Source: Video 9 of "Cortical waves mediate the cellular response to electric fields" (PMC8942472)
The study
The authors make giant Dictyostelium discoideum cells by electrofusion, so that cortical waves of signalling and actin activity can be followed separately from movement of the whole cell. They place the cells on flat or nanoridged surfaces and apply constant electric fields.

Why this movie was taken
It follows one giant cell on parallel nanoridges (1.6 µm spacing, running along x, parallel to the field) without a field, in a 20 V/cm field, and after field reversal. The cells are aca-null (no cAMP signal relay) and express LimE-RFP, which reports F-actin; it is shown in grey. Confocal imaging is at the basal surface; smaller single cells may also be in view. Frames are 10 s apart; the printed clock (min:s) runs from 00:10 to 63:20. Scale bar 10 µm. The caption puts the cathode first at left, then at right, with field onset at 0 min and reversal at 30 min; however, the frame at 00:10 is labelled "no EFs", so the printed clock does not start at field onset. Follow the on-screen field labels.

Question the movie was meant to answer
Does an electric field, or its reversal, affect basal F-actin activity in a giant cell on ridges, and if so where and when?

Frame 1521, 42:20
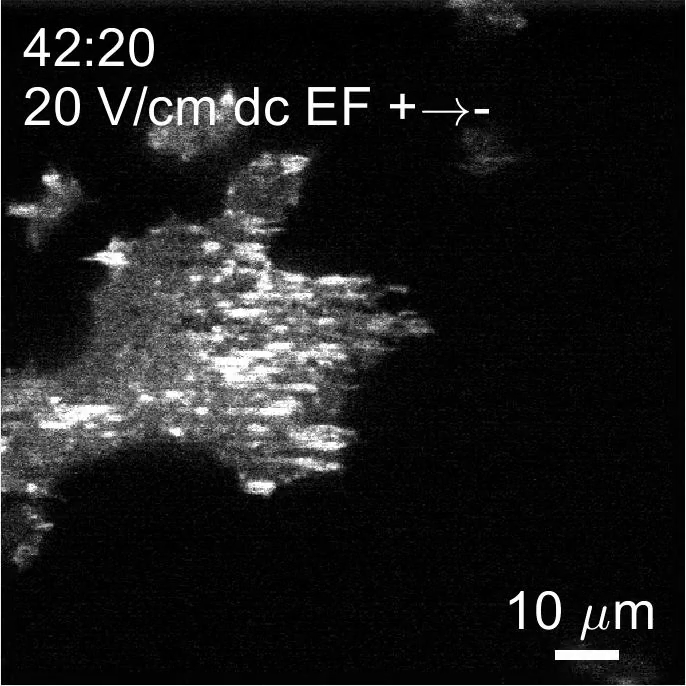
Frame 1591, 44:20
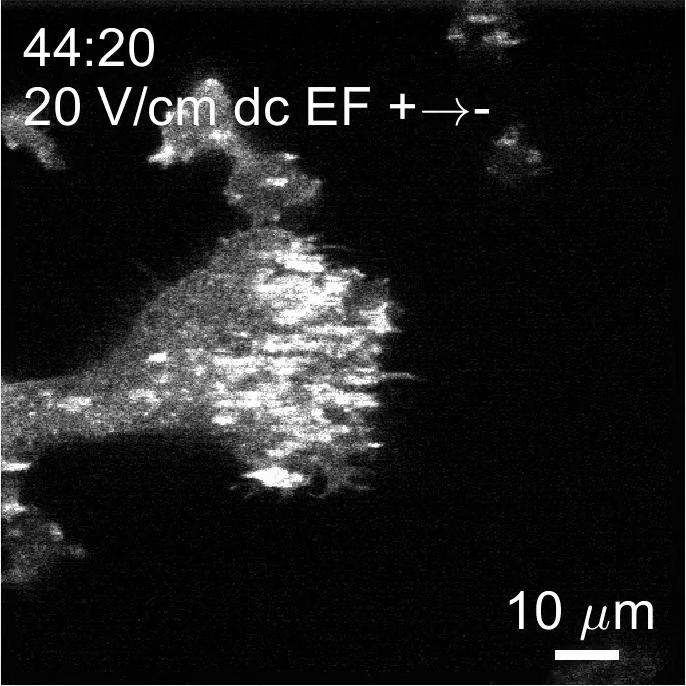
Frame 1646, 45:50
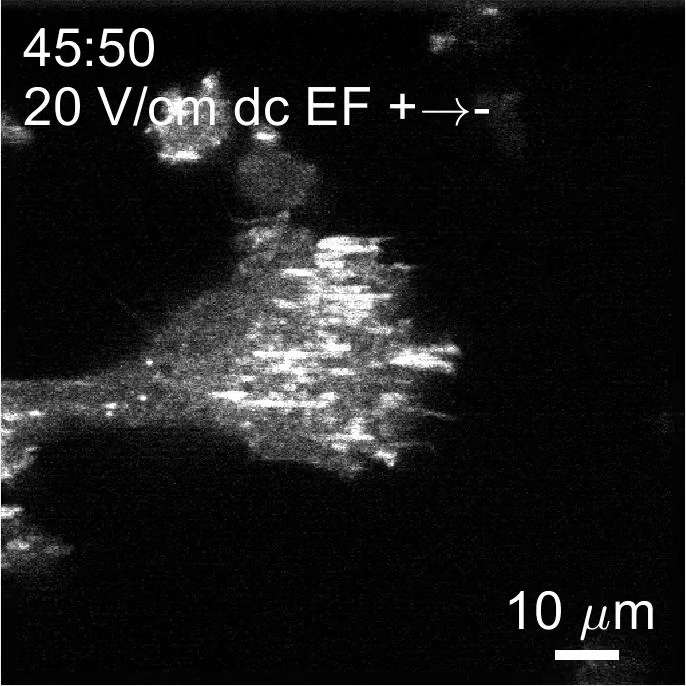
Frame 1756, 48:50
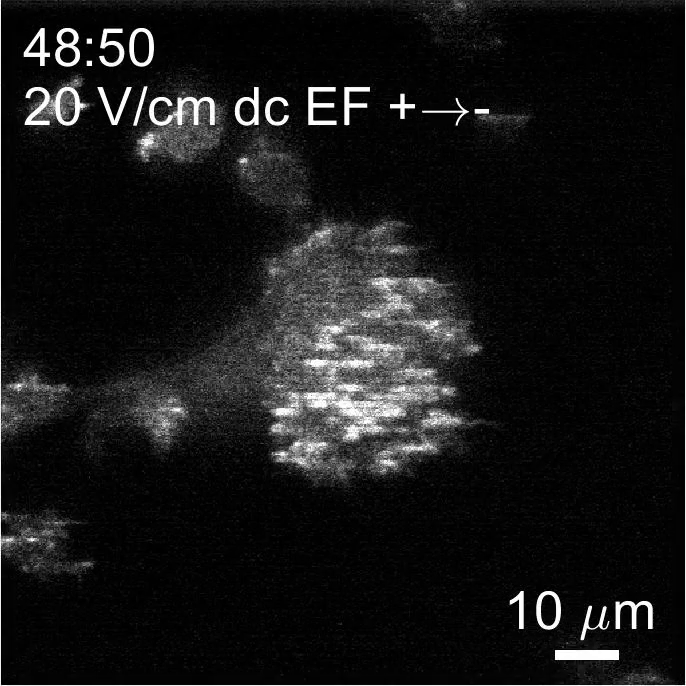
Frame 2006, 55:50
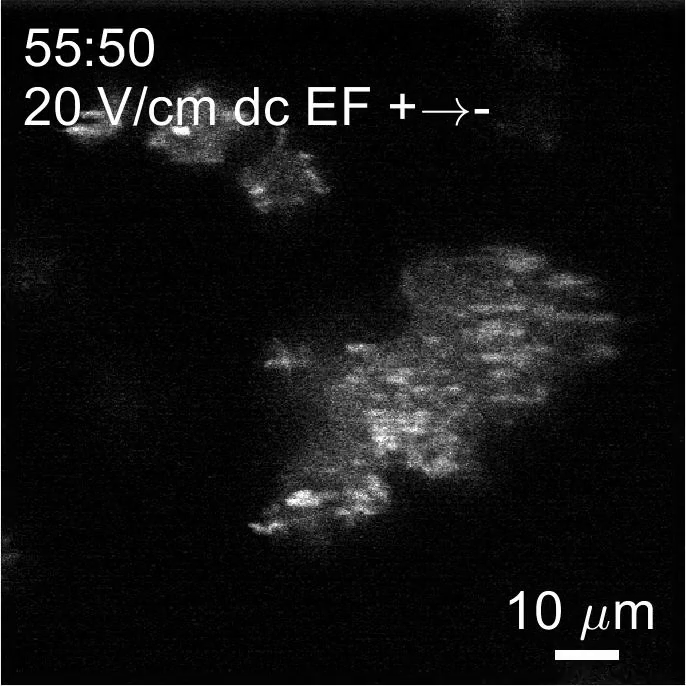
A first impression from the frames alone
F-actin front bias holds while the tail is tethered and is lost when the link breaks. Seen: from about 42 to 48 min the cell is stretched between a broad streak-filled front and a quiet tail that narrows from about 9 to 7 µm. The tail link parts between 49:10 and 49:50. By 50:00-50:40 streaks fill most of the attached base, with a dense patch at the tail root, and front bias does not clearly return. Known: in neutrophil-like cells membrane tension can confine front activity. Inference: tether tension may suppress firing in the rear, so rupture lets the excitable network invade it. The lower anode arm also flares at 42:20, after the upper arm tore at 40:30-41:10, a weaker parallel. One cell cannot separate cause from coincidence.

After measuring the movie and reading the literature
Rear actin flare precedes, not follows, tail break
In one giant amoeba steered by an electric field, actin activity did shift from the front to the tail end around the time the tail broke, but it began more than two minutes before the last link parted, so the break itself did not set it off.

First, what is missing: this is one event in one cell, with no tension readout, no cut and no second rupture in five other movies. Cause is untested. What can be tested is order.

After field reversal the giant cell is stretched between a broad front full of actin streaks and a tail running off the image. The first reader saw front bias hold while the tail was tethered and vanish when it broke, and proposed that tether tension kept the rear quiet.

The change is real. Streak asymmetry is +0.72 at 44-49 min and about zero by 50:10; it rises again only in the last two minutes. Inside the attached base the rear quarter goes from 0.11 to 0.42 while the front falls to 0.09. Total streak cover barely changes: activity relocates.

The order does not support rupture as the trigger. Video 12 is the same cell in a higher plane (mask overlap 0.73-0.85). There the link persists after it fades from the basal plane and parts at about 50:10-50:40. Actin clusters on the tail margin pass three standard deviations above baseline at 47:40 and stay there; the basal rear first exceeds the front at 49:00. Both precede final parting. The link had been thinning since about 46:00, however, so gradual slackening remains possible (0.2).

Part of the apparent bias is geometry: from about 46:30 the tail lifts from the ridges and blurs in the basal plane. The earlier quiet tail, in focus to about 46 min, is genuine.

Other evidence is mixed. In Video 6 a rounded cell with no tether keeps front bias at 48-54 min (front about 0.5-0.6, rear 0.15-0.24), so a tether is not needed for bias in that cell. Its earlier arm shortening shows no flare by eye, but its numbers are spoiled by a touching neighbour. In the main cell, right-arm retraction at 20:00-22:30 is followed by a small transient rear rise, 0.05 to 0.16, without loss of bias; this counts mildly against my reading.

The likeliest account (0.6, inference) is that ruffles start on the margin of a lifted, still linked tail, touch down on the ridges and carry streaks into the base. The paper plots front bias to 12 min after reversal and names a back-retraction stage after field onset, but the passages and figures opened do not analyse this event. The nearest work opened is tension limiting actin in neutrophils. What is left as new is a time order in one cell.

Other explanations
(a) Final rupture releases tension and starts rear firing (the reader's view). For: close timing; front falls as rear rises. Against: dorsal clusters lead final parting by about 2.5 min and the basal rise leads by about 1 min. Rupture could still have helped sustain the shift. Probability 0.05.
(b) Gradual slackening or loss of adhesion of the tail from about 46:30 disinhibits the rear. For: the order fits; a small transient rear rise (0.05 to 0.16) also follows right-arm retraction at 20:00-22:30. Against: that rise is within the usual scatter for this cell (rear 0.05-0.30 at 16-20 min), did not abolish front bias, and Video 6 shows no rear flare by eye; no tension readout. Probability 0.2.
(c) Focus only. Against: the dorsal rear is also quiet at 44:40-47:20, and the in-focus tail was quiet until 46 min. It explains part of the bias number, not the flare. Probability 0.05.
(d) Random excitable patch, or contact with a small body beside the tail at 48:40-50:50. Not testable. Probability 0.10.
The 42:20 lower-arm flare is visible but the arm is cut by the image edge, so it tests nothing.

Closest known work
Nearest opened: PMC4900667 (passages): in neutrophils membrane tension limits actin assembly through PLD2-mTORC2. Same: tension as a brake on actin. Differs: tension measured and perturbed; no natural tail break, no field. Left as new here: only the time order in one giant cell, in which rear clusters start after the tail lifts and before it parts.
PMC8942472 (source, opened): front bias of waves in a field, and retraction at the back before steady migration; no analysis of tail detachment seen.
PMC7425996 (abstract and passages): Dictyostelium adhesion stimulates Scar/WAVE phosphorylation, which falls on de-adhesion. Differs: phosphorylation tunes pseudopod lifetime, not initiation.
PMC7140849 (abstract only): model of basal waves from protrusions confined by the substrate.
PMC3308728 (Houk 2012, not opened; seen only as a reference): tension confines signals to the leading edge; a lead only.

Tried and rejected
Whole-cell asymmetry alone: its mask includes the lifted tail; replaced by streaks inside the attached footprint. Basal link minimum as time of break: the dorsal plane shows the link persisting. First dorsal-rear threshold failed on a dim baseline before 43:40; rerun with 44:40-47:20 as baseline and a fixed box. Right-arm retraction, first judged by eye as no flare, was measured: a small transient rise, now reported against my reading. Video 6 was measured as a front-rear contrast, but its shortening arm was judged by eye: its right-quarter numbers at 27-33 min include contact with a neighbour cell and read 0.22-0.31, so they neither show nor exclude a rise.

